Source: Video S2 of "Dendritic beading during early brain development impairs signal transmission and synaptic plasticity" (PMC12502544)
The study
The authors expose the developing mouse brain to strong glutamate receptor stimulation or seizure-like activity, in acute brain slices and in awake pups, and study neuronal dendrites, calcium signals and synaptic function.

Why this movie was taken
It is the in vivo part, recording neurons and behaviour together before and during NMDA (a glutamate receptor agonist). The pup (Thy1-GCaMP6s; P15 in the movie legend) is awake and head-fixed on a treadmill. NMDA (125 µM, 10 min) is applied through a perforated cover glass over the sensory neocortex. Left: two-photon imaging of GCaMP6s, a calcium indicator expressed sparsely in neurons (brighter when calcium rises), shown in false colour, apparently dark blue for low and yellow for high signal; single plane, 150-300 µm deep, about 29 frames per second. Right: infrared-sensitive camera view of the pup. Labels mark 'Baseline' and 'NMDA (8'-10')', taken to be minutes of NMDA. There is no running clock; playback speed is not known. Scale bar 50 µm (left).

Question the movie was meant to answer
How do neuronal calcium activity and the pup's locomotion compare between baseline and NMDA application, and how do they relate to each other?

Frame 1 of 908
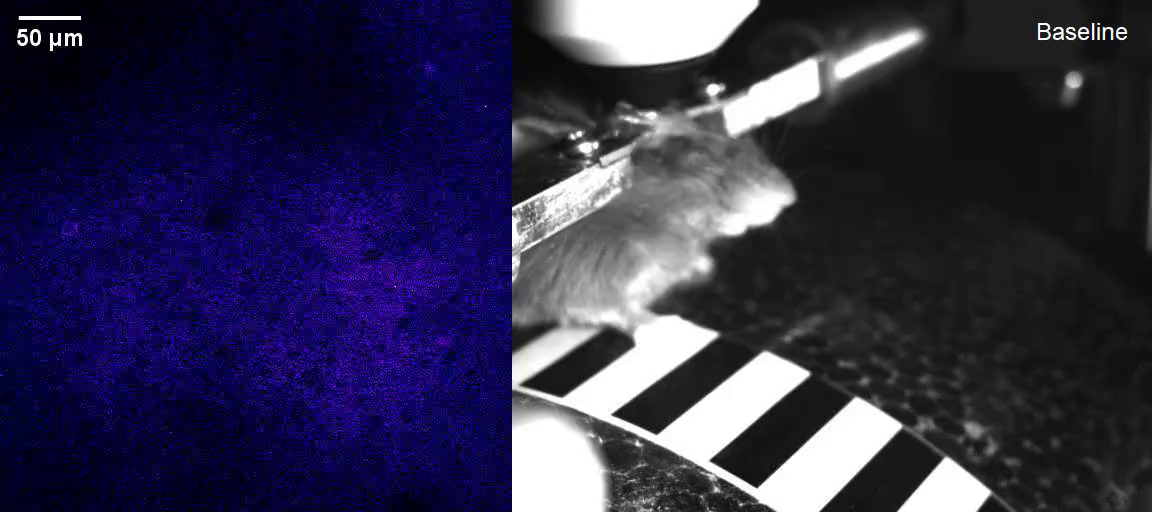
The system is the sensory neocortex of an awake two-week-old mouse, viewed in the upper layers where pyramidal cell bodies sit among a dense felt of dendrites and axons. In these neurons, calcium enters through voltage-gated channels when they spike, and through NMDA receptors when glutamate binds while depolarization expels the magnesium that plugs the pore. Pumps and exchangers then return calcium to low resting levels. GCaMP6s reports that balance, rising quickly with spike bursts but decaying over a second or so. NMDA applied over the cortex will activate the receptors directly, testing whether neurons still produce discrete, recoverable transients or become overloaded, and whether the pup's movement changes with them.

At baseline, the neurons in this plane are mostly at low calcium: GCaMP6s signal is dim and diffuse, probably mainly neuropil, with only one or two faint cell-sized outlines and no brightly active soma. The small dark gaps are probably unlabelled or quiet cell bodies and vessels. The unevenness across the field may reflect expression or optics rather than activity. The head-fixed pup is crouched with a forepaw on the wheel; a single frame cannot show whether it is walking or resting.

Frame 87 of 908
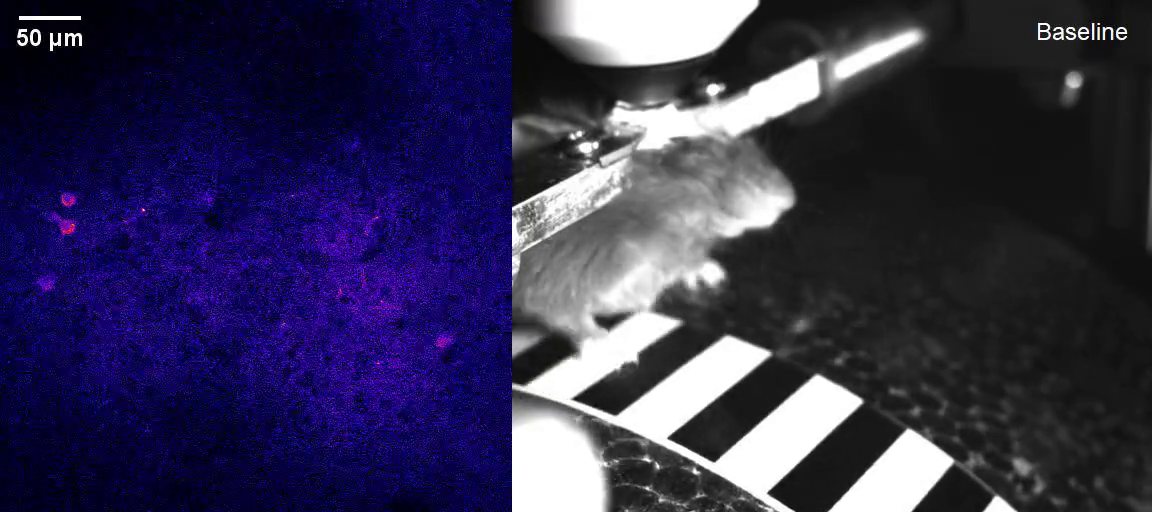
A small group of cortical neurons and the neuropil around them go from rest to a shared calcium rise, and the pup then starts to move. The pup was resting at first, with wheel and paws still and the cells near resting calcium. Then two neighbouring somata brighten, including one that was only a faint outline before, along with a few others across the field and some thin processes, probably dendrites or axons. They most likely fired spike bursts that opened voltage-gated calcium channels. The brightest cells are rings because GCaMP6s stays out of the nucleus, as expected in healthy neurons.

The diffuse neuropil rises with them, by roughly 15% on both sides of the field, so many fine dendrites and axons outside these somata are probably active too. Few somata light up, but the event is not confined to them.

The rise begins about 16-20 frames before the wheel turns and the forepaws shift. Paw feedback from stepping therefore probably did not start the activity. Arousal, movement preparation, unseen whisker or muscle movement, or a spontaneous network event could have. One episode cannot separate these, and the order assumes the two recordings are well synchronized.

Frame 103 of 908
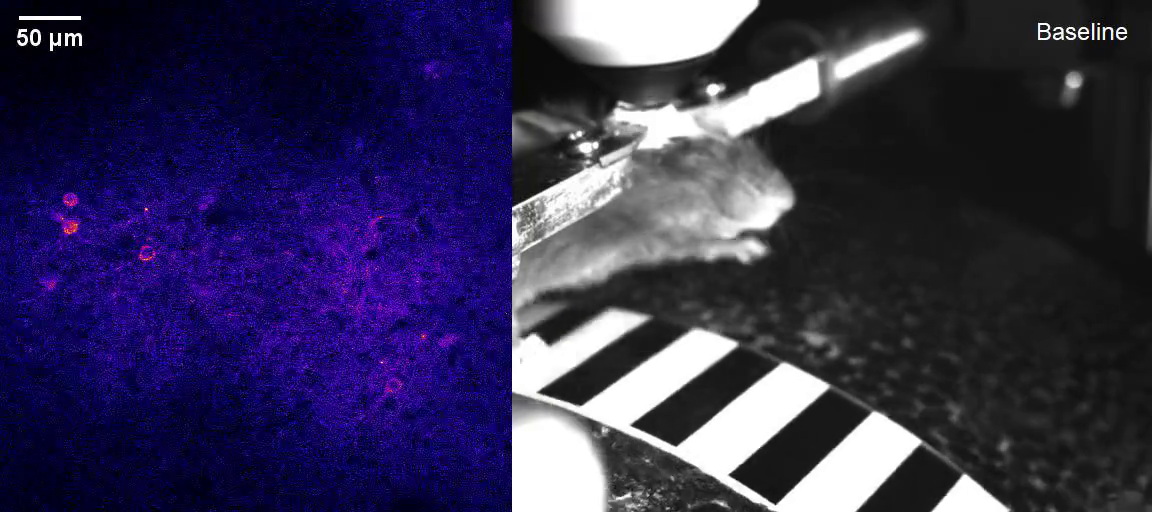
The pup is now running in full strides, and the active set of cortical neurons grows while it does so. A forepaw reaches forward, comes down onto the turning wheel and another reach follows, so this is rhythmic stepping rather than a single postural shift. The neighbouring pair stays bright, and its lower member brightens further. GCaMP6s decays slowly enough to hold some signal, but a further rise probably needs continued spiking.

Two more ring-shaped somata join only late in the interval, one near the pair and one on the far side of the field, while a cell active earlier near the latter has dimmed. The neuropil climbs to its highest level so far at the same time, so the late cells join during a broader rise in network activity and could be driven by paw, whisker or arousal-related input during running. The tissue has shifted a few micrometres and the far-side cell dims in an abrupt step, so a small focus change may contribute to cells appearing or fading. Few somata are active even at this peak.

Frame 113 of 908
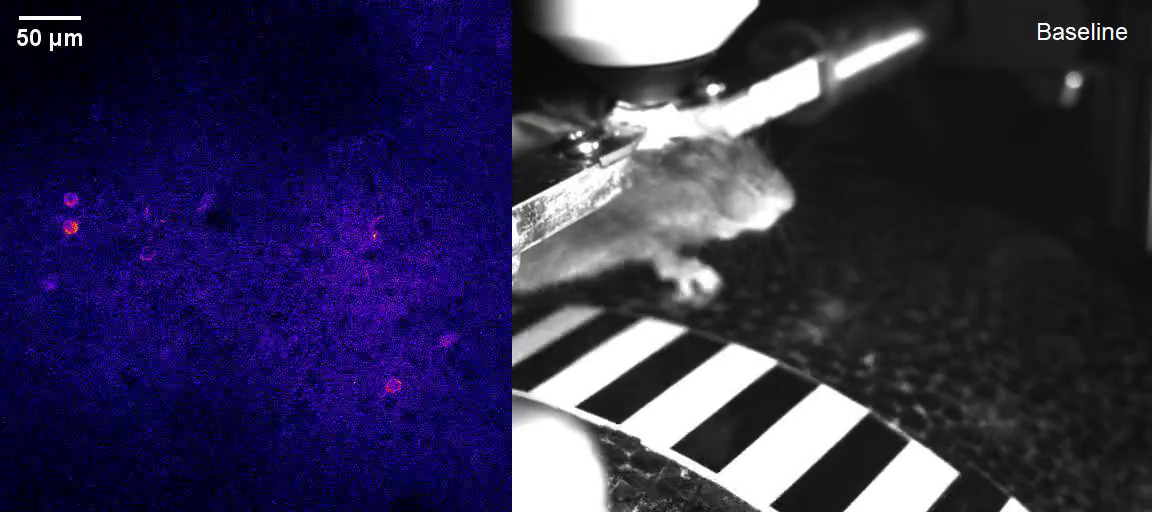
The pup keeps running while the neuropil and much of the active set pass their calcium peak and begin to fall. The ring-shaped soma near the pair fades to a faint arc, the upper cell of the pair starts to dim and the neuropil drops part of the way back toward rest. If firing has slowed, calcium pumps and Na⁺/Ca²⁺ exchange would be returning these compartments toward rest, the kind of recovery NMDA will later challenge. Because only part of that ring remains, slight movement out of focus may add to its fading.

Two cells depart from this common decline. The far-side soma that had just joined brightens strongly before starting to weaken, still a clear ring, and the lower cell of the pair stays near its brightest, so both have probably fired later or longer than their neighbours.

Meanwhile the forepaws lower, meet the turning wheel and reach again. No soma visibly flickers with the step; GCaMP6s decay would smooth such rhythm anyway. A shared drive that is ending, filtered by each cell's own inputs, could explain this mixture, but one bout cannot establish it.

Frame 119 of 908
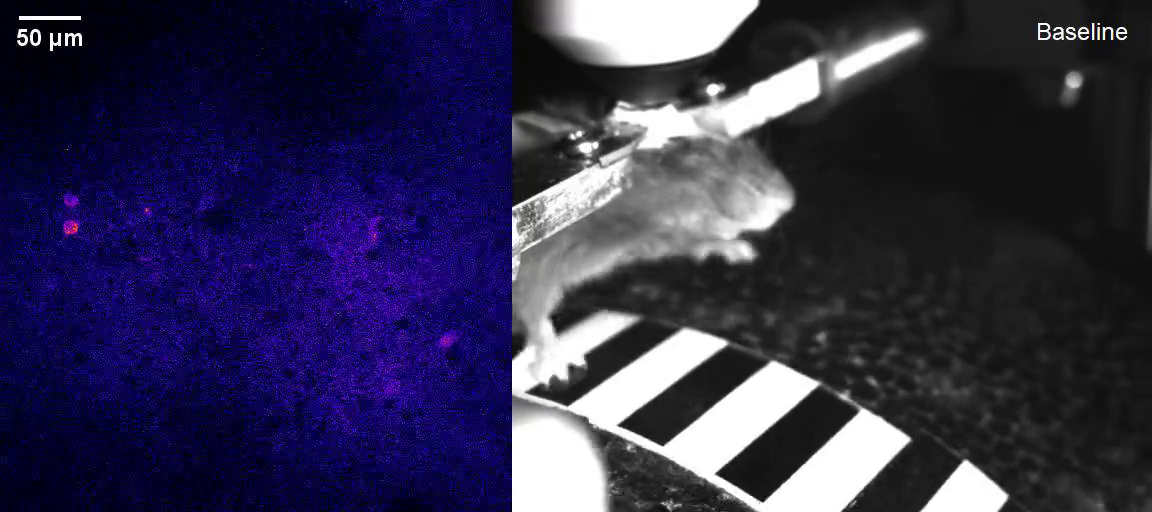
While the pup keeps running, the shared calcium rise recedes across the neuropil and most active neurons. The neuropil falls most of the way to its resting level, the upper cell of the pair dims by about a quarter, the lower cell dims slightly, and the far-side soma that had been a clear ring is nearly lost. If firing has stopped, calcium extrusion would be restoring resting levels while running continues, arguing against simple tonic drive of every cell by locomotion.

A small focus change probably adds to this at single cells. The far-side ring's neighbour becomes more distinct, in an abrupt step, just as the ring disappears, and the pattern of dark gaps around them changes slightly. Stepping can displace the brain this way. Such a local step would not by itself explain the parallel neuropil decline on both sides of the field. The forepaws complete another step, one planted on the turning wheel and the other reaching toward the chin, and no soma clearly follows that rhythm.

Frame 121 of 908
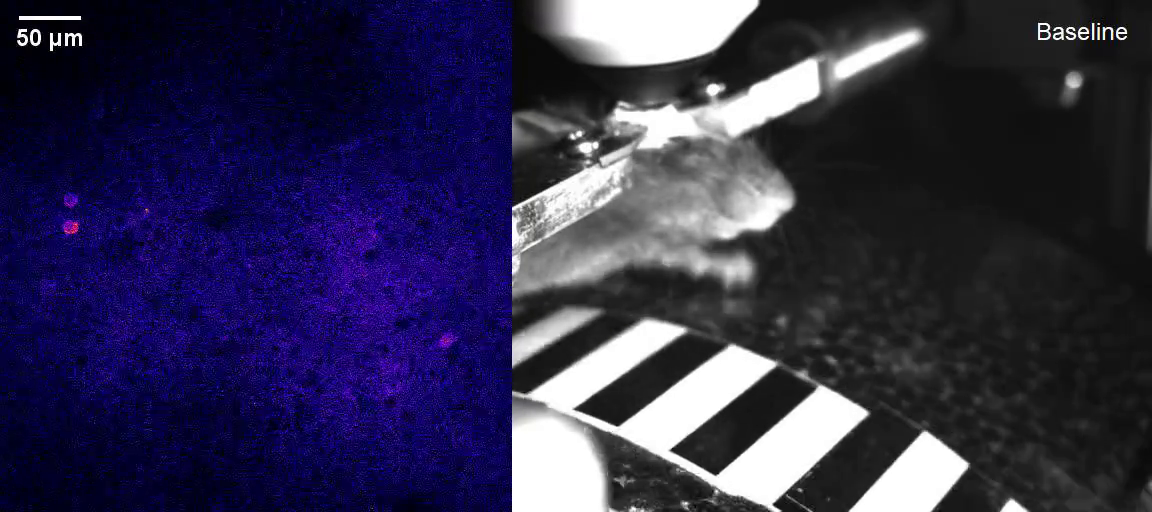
The pup keeps running, and its cortical neurons show no clear new recruitment. The pair stays visible but both cells are slightly dimmer, continuing the decline that began a little earlier. Calcium extrusion therefore probably now outpaces entry, even though these cells started from a high enough load to remain the brightest in view. Their outlines are too noisy over so short a step to tell whether the plane has moved relative to their nuclei.

The far-side soma that was fading is now lost in the neuropil, while its neighbour persists. With the neuropil falling as well, a real fall in its calcium is likely, although focus need not stay equal across the field.

The planted forepaw has left its visible place on the wheel, the reaching paw starts to lower and the wheel turns on. This is only part of a stride, too short to test whether firing follows steps.

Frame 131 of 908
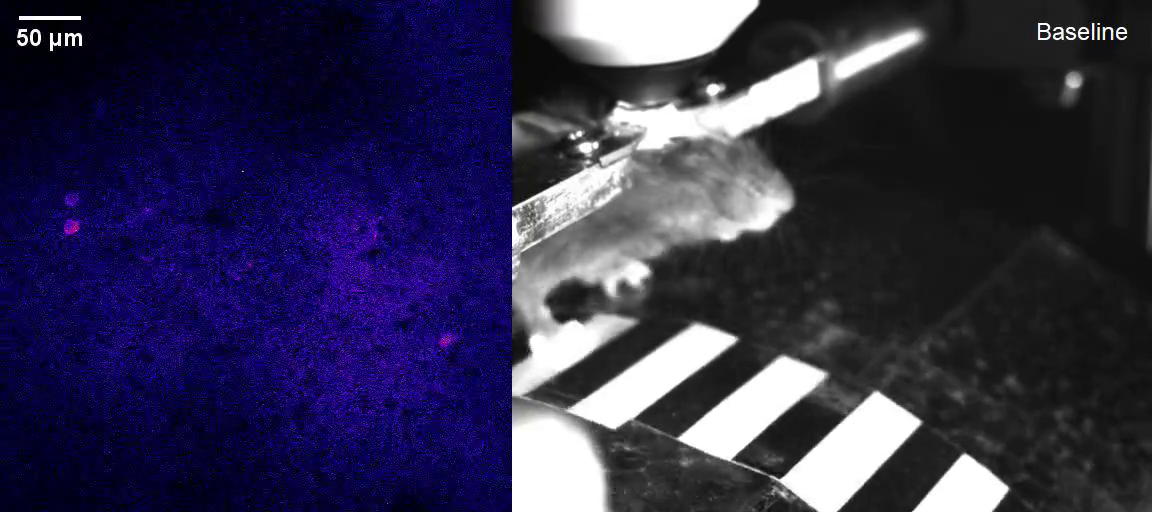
The pup keeps running while calcium in its last active cortical neurons continues to subside. The neighbouring pair and the surviving far-side soma stay visible through at least one more stride, as a forepaw lands on the turning wheel, another reach follows, and a paw is then lifted while another contact is made further back. The pair is nonetheless dimming: the lower cell loses roughly a fifth of its signal and the upper cell is faint. The neuropil has settled close to its resting level. Entry is probably no longer keeping pace with extrusion in the pair, while the far-side soma stays steady and may still be spiking.

By the end, a small bright spot beside the pair, probably a dendrite or axon cut in cross-section, smears within one frame, which fits a brief focus shift during stepping better than a calcium event. The far-side ring that vanished earlier is still missing; since its neighbour remains, its calcium has probably fallen. Calcium activity has thus become sparse while running continues, and no soma visibly brightens with each step.

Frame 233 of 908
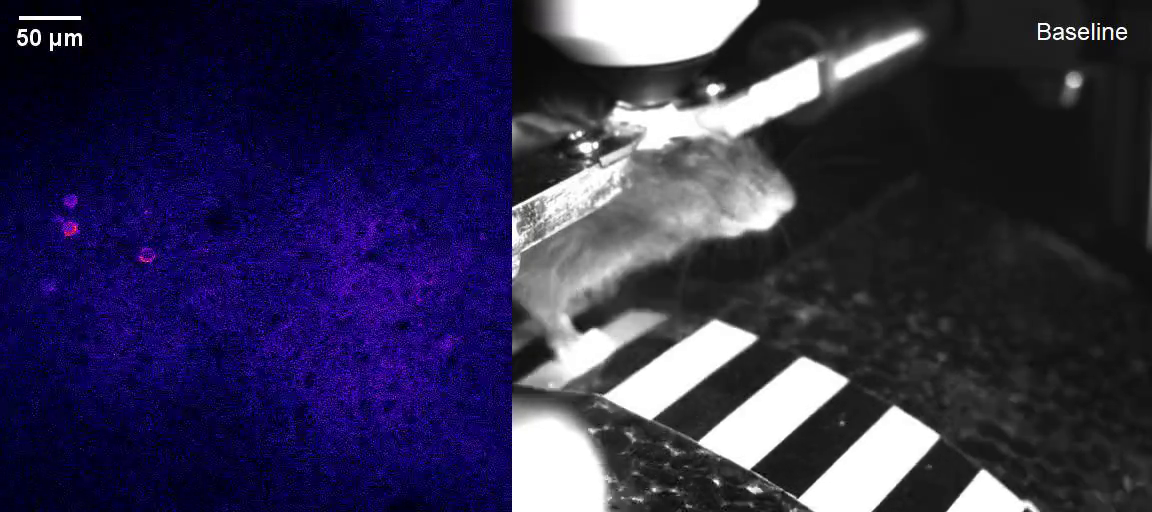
The pup stops running, and during the pause its cortical network rebuilds a broad calcium rise before running resumes. As the wheel halts, the neighbouring pair sinks to less than half of its earlier peak and the far-side soma soon fades too. The pair then brightens again with the body nearly still, and keeps climbing through the pause. Renewed spiking without locomotion is the likely cause, so stepping is not needed to drive these cells.

The neuropil then ramps up on both sides of the field to roughly a quarter above rest, falls slightly and peaks again. Somata join at different points of this ramp: a cell active in the first bout returns, a ring-shaped soma near the pair brightens strongly, another soma flashes only briefly, and scattered puncta, probably dendrites or axons in cross-section, light up. The wheel has barely moved by then, apart from small forepaw and wheel nudges. Full running follows, repeating the order of the first bout and favouring arousal, movement preparation or a spontaneous network event over stepping feedback. Two episodes still do not establish causation.

As running resumes, the neuropil is already falling, the puncta and one late soma are lost and the new ring dims, so the population rise ends near movement onset instead of lasting through the bout.

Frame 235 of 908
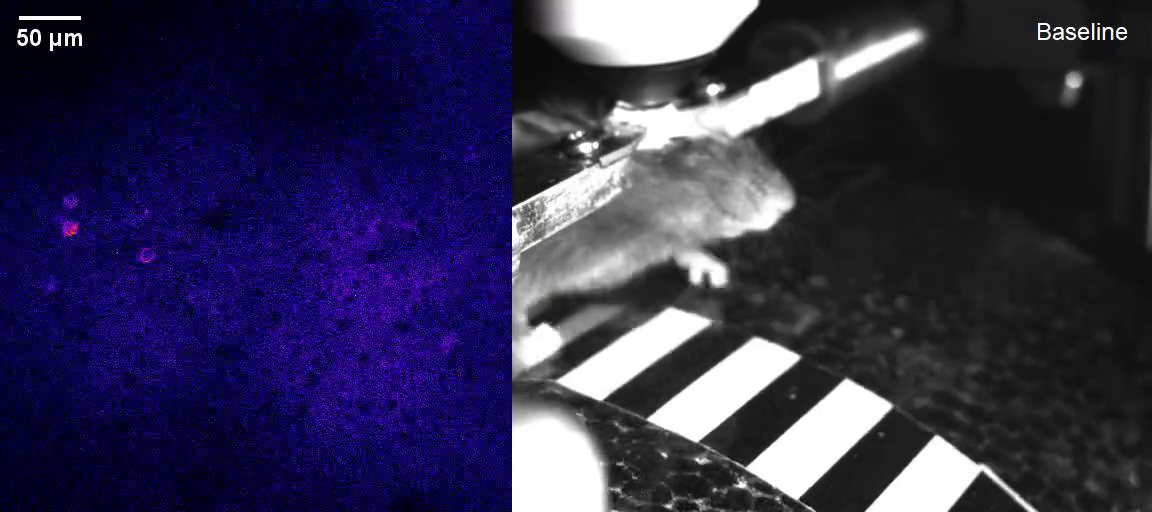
The pup continues its new running bout, swinging one forepaw forward beneath the chin. The wheel surface moves back under its body, and the other paw seems to be carried back with it, as in the stance phase of a stride.

Its cortical neurons show no new recruitment, and the calcium rise that preceded the bout keeps subsiding. The neighbouring pair and the ring-shaped soma that brightened before the bout stay visible, but the upper cell of the pair and the ring dim with this reach. This continues a decline that the neuropil and both cells had already begun as the wheel started to turn, so calcium extrusion after the pre-running burst is the more likely cause, with brain movement a possible addition. The lower cell stays bright, probably through continued spiking or because it started from a larger load. This fraction of a stride cannot separate the two.

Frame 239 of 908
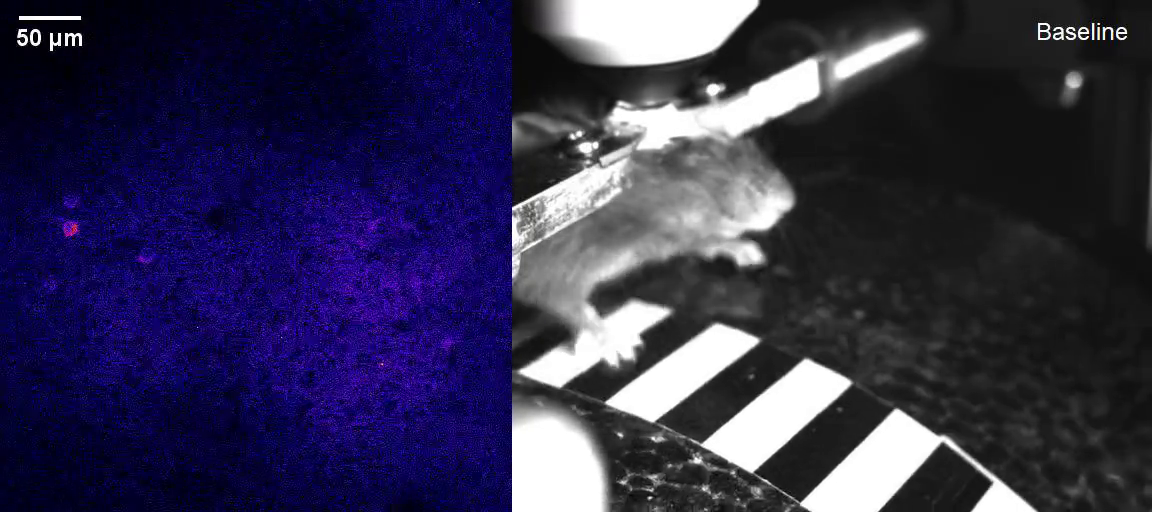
The pup carries its running bout through a forepaw exchange: the paw that was reaching drops toward the wheel, and now one forepaw is planted with digits spread while another extends beneath the chin. This looks like alternating stance and swing.

Its cortical neurons recruit no clear new soma during this exchange. The ring-shaped soma that brightened before the bout fades to a smear, and the upper cell of the pair becomes fainter, while the lower cell dims only slightly. The neuropil falls in parallel, so the simplest reading is that the pre-running burst is over and its calcium is being extruded, with the lower cell still spiking or starting from a higher load. In adult Thy1-GCaMP6s mice the signal halves in about 0.4-0.7 s [PMC4177405], and the ring here halves within about five frames. The excerpt is therefore probably shown faster than real time, leaving enough time for indicator decay. Movement out of focus may still add to the dimming. No soma visibly brightens with the paw exchange.

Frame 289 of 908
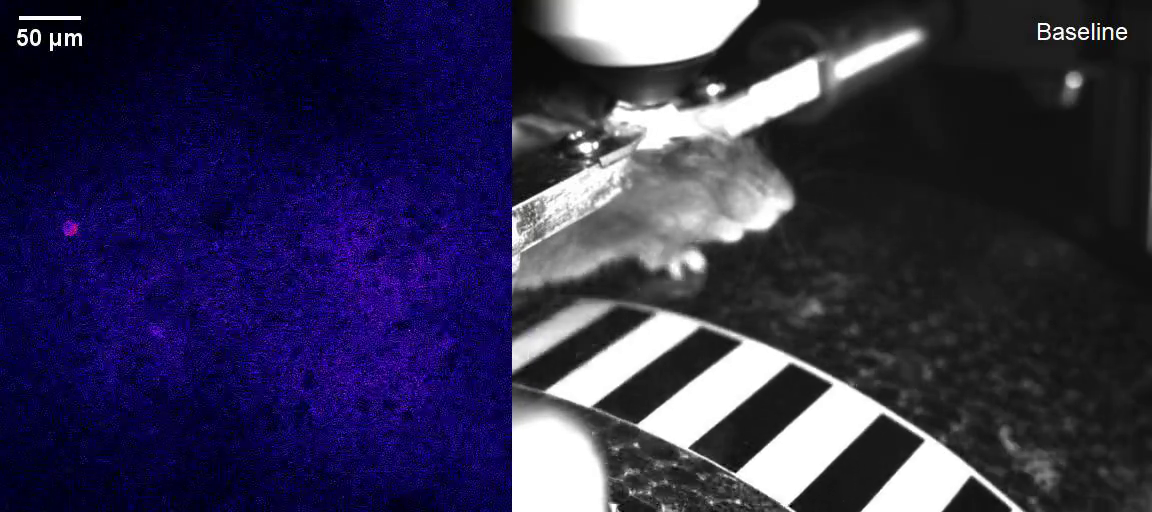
The pup halts briefly and then starts stepping again, while the active set of cortical neurons contracts to little more than one cell. During the last steps before the halt, the ring-shaped soma that brightened before the bout is lost and the upper cell of the pair fades more gradually. The neuropil settles near its resting level. None of them recovers afterwards, so firing has probably ended and calcium extrusion has restored low levels; movement alone does not hold most of these neurons at high calcium.

The wheel then stays almost still while the forepaws are repositioned and drawn together on it. The lower cell of the pair remains bright through this pause, falls by about half as the paws and wheel move again, and recovers by the end, probably through intermittent spiking, though movement could add to the dip. A small far-side structure brightens and fades.

Unlike the two earlier bouts, this restart follows no visible recruitment of somata or rise in neuropil. A population calcium rise in this plane is therefore not required before stepping, unless the restart is simply the same bout continuing. A weak spot below the lost ring appears only at the end, too briefly to call recruitment.

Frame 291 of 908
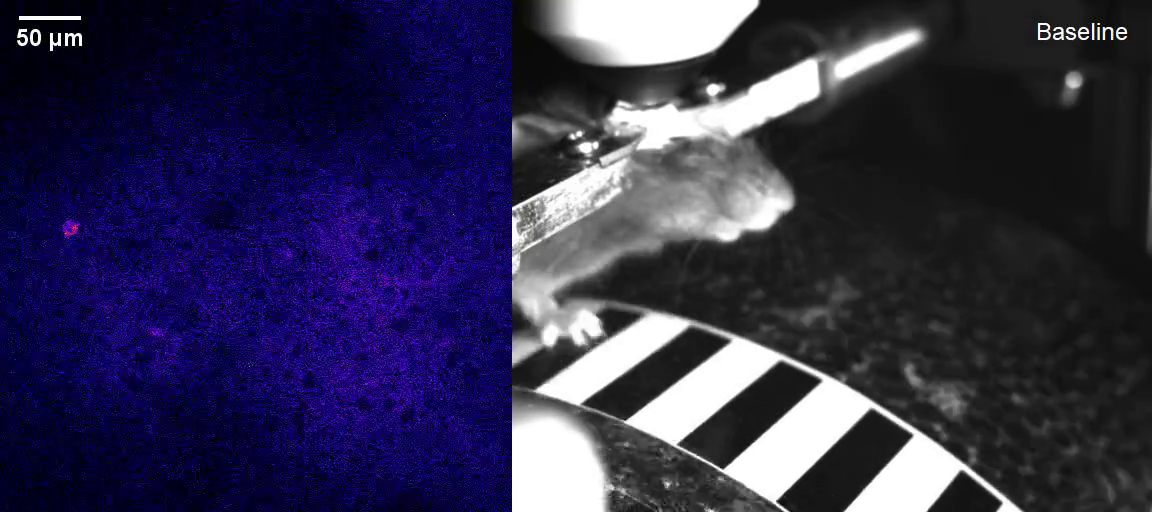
The pup puts a forepaw down on the wheel with its digits spread, probably the one just held beneath its chin, so that tuck looks like the end of a swing phase. The wheel pattern has shifted with it, so the stepping that restarted after the brief halt continues.

Paw contact brings no clear new recruitment among the cortical neurons. The lower cell of the pair stays bright, essentially unchanged, after recovering from its dip. It again shows a darker centre, consistent with GCaMP6s still being excluded from its nucleus, although outlines vary from frame to frame and a tiny focus shift could account for the change. Its calcium entry is probably still balancing extrusion over this short step. The weak spot below the lost ring persists only as a faint arc. It could be the edge of a weakly active soma or a process, but its small change could equally be focus, so it still does not count as recruitment.

